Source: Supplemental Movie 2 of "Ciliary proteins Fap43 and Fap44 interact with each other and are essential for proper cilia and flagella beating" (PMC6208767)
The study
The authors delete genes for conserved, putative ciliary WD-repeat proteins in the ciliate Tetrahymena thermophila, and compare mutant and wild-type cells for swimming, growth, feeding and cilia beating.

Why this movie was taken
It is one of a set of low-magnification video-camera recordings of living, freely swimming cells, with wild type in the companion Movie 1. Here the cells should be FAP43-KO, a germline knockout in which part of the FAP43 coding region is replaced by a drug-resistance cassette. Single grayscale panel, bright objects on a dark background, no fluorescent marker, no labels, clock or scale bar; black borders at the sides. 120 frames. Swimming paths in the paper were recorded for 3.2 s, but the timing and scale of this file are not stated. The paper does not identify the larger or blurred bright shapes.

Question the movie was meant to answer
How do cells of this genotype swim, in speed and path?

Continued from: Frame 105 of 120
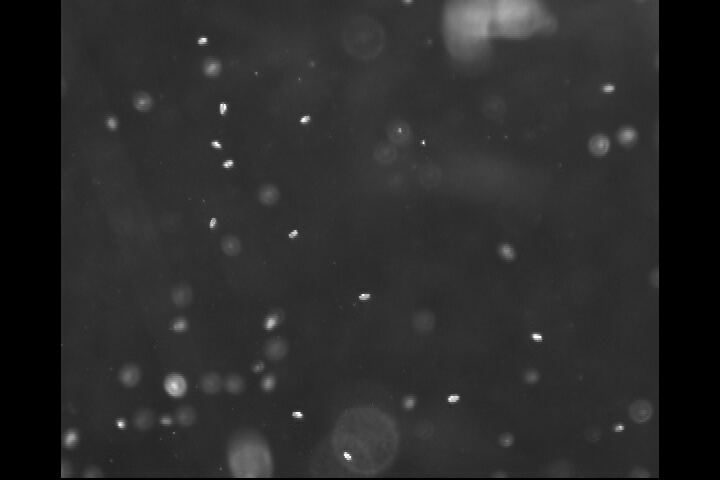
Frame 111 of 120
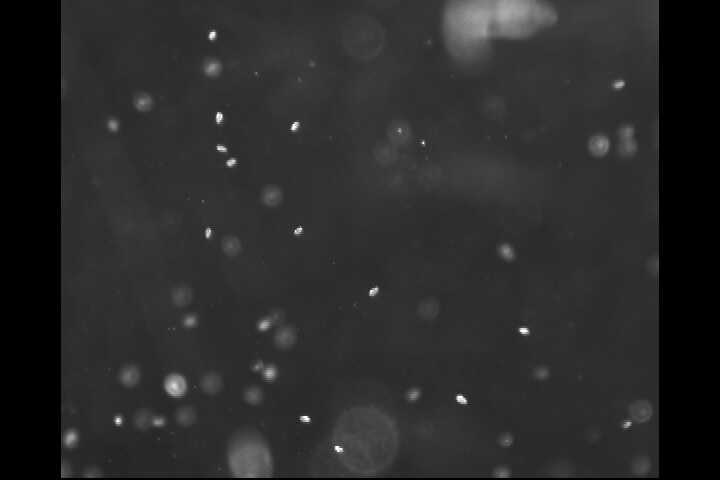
The swimmer near the large pale disc now closes its circle as its cilia keep pushing it forward. It advances most of a body length rightward, and its axis passes through level into the down-right tilt it had around frame 41. The easing at frame 105 was therefore another pause in a complete clockwise loop, as expected for circular swimming or a wide helix viewed partly end-on, with curvature that varies along the way.

Counterclockwise turning still prevails elsewhere. The central cell tips further up as it runs up-right, the one above centre steepens down-left, and the one crossing the disc flattens toward left. Uneven thrust or surface drag remains the likely cause.

One out-of-focus lower-left swimmer covers about two body lengths, while several sharp cells left of centre gain only a third to a half. Most other out-of-focus swimmers advance about one length, no further than the sharp ones, so depth alone does not set the pace and cell-to-cell variation in thrust is the simpler reading. Fap43's role remains untestable here.

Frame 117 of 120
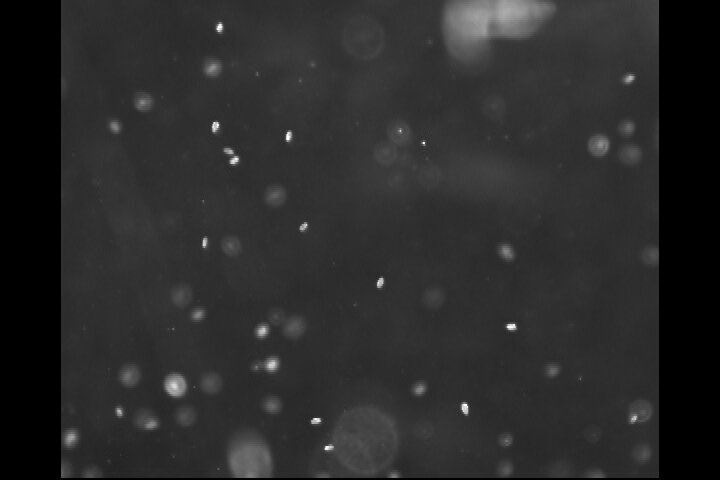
The best-followed swimmers keep circling as their cilia push them forward. The clockwise swimmer beyond the large pale disc now swings from down-right to almost straight down, its frame-48 heading, so it has begun a second loop after about 70 frames. The central cell moves about a body length up-right as its axis tilts steeply upward, still turning counterclockwise. From up-left at frame 48 it has turned about three-quarters of a circle, and with its first, full loop already closed it is well into a second. The clockwise cell turns somewhat faster over the same stretch. Repeated loops favour circling through uneven thrust or surface drag, though a wide helix seen partly end-on remains possible.

The cell crossing the disc levels out leftward, and the one above centre steepens downward, both counterclockwise. An out-of-focus lower-left swimmer again covers nearly two lengths, while one of two close neighbours in the upper left barely advances. Sustained forward thrust with curved paths is clear; any Fap43-dependent change needs timing and wild type.

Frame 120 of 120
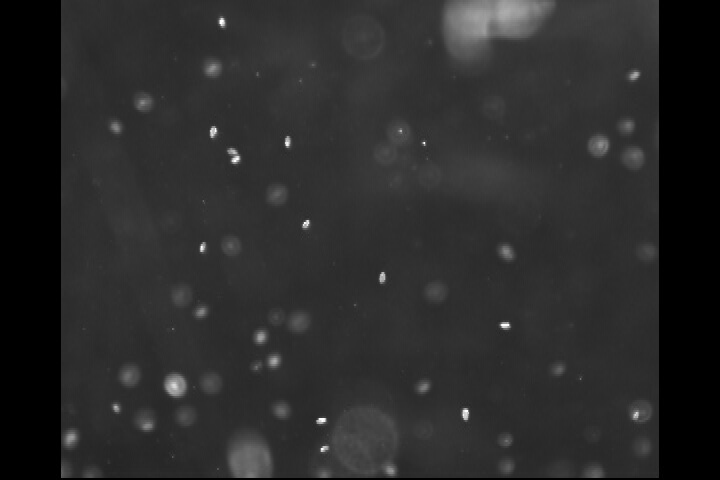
The cells are still swimming forward on curved paths as the recording ends, with no switch in state. Most sharp swimmers cover about half a body length in these three frames, matching their earlier pace. The clockwise swimmer right of the large pale disc comes to vertical and runs straight down, continuing its second loop. The central cell comes upright as it climbs, and the leftward swimmer beside the disc tips slightly downward, both counterclockwise. Curvature this persistent favours uneven ciliary thrust or surface drag over brief steering, though a wide helix seen partly end-on remains possible.

Thrust still differs between cells. One out-of-focus swimmer at lower left covers nearly a full length, while one of the close upper-left pair barely moves.

If these are FAP43-KO cells, as is likely, losing Fap43 leaves cilia able to sustain forward swimming, as expected if it tunes inner-arm I1/f rather than powering the beat. In the companion recording, probably wild type, cells of the same apparent length advance about twice as far per frame on nearly straight paths. That fits weaker or less balanced propulsion here, provided both files share one frame interval.

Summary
Rows of cilia propel each Tetrahymena. Dynein motors bend every cilium, and the balance of thrust around the body sets the path. In other work, Fap43 helps tether the motor heads of inner-arm dynein I1/f, which tunes bending. Beating itself is not resolved here.

Most swimmers kept moving forward throughout, at roughly one body length every six frames. A few managed only a third of that, and a few nearly twice. Out-of-focus swimmers kept the same typical pace as sharp ones.

Two kinds of path coexisted. About nine sharp cells curved counterclockwise, with body axis and path turning together. The topmost cell and the one above centre closed a loop by about frame 62, one at the upper right by about 90, the central cell by about 102, and a lower one near the end. One cell beside the large pale disc turned clockwise throughout, closing a loop between about 41 and 111. Other cells, including nearly all the out-of-focus ones, swam roughly straight, many on wavy tracks. One fast lower-left cell stalled near 27, crept back by 34, and swam steadily upward from 48. The slow cell left of centre nearly stopped around 55–67 and left on a new heading, and the clockwise cell almost paused around 84–88 while turning sharply.

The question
The movie answers much of it. Cells swim forward, either in loops about four to six body lengths across or along straighter, wavy courses. Several wavy tracks repeat two to four times, about every three to five body lengths, as expected for helices seen side-on. The loops are circles or wide helices seen nearly end-on.

Absolute speed is unknown, because frame interval and scale are not given. In the companion recording, probably wild type, cells of the same apparent length cover one body length about every three frames, and sharp cells there follow nearly straight tracks. If both files share one frame interval, these cells swim at roughly half the companion's speed and circle far more. This fits impaired propulsion after FAP43 loss. It rests on one recording each and on genotypes inferred from file order, and depth movement makes individual speeds minimum estimates.

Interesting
1. Circling appears only in sharp cells, while blurred swimmers go straight, and the turn is nearly always counterclockwise. Cells held near one surface and rolling with one handedness would do this; alternatively, uneven thrust around the body curves the path. The bias and its link to the focal plane are fairly certain, the cause unknown. Sharp cells in the companion rarely circle, but their depth relative to a surface is unknown. Track wild type, knockout and rescued cells in three dimensions, at both surfaces and in deep chambers.

2. The slow pace is not just surface drag. In other work, wild-type T. thermophila trapped at a water–air interface slow markedly (PMC3794946), yet here straight, out-of-focus swimmers are no faster than circling ones. Weaker ciliary thrust is therefore likelier. I am fairly sure of the comparison, less sure of the cause. High-speed imaging of cilia, matched to each cell's speed and depth, would test it.

3. The stalls with new headings (27–48, 55–67 and 84–88) could be brief calcium-triggered reversals or pitching through depth. Only the fast cell crept back, and its leading end was unclear, so confidence is low. Resolve ciliary orientation at high speed, with and without external calcium.

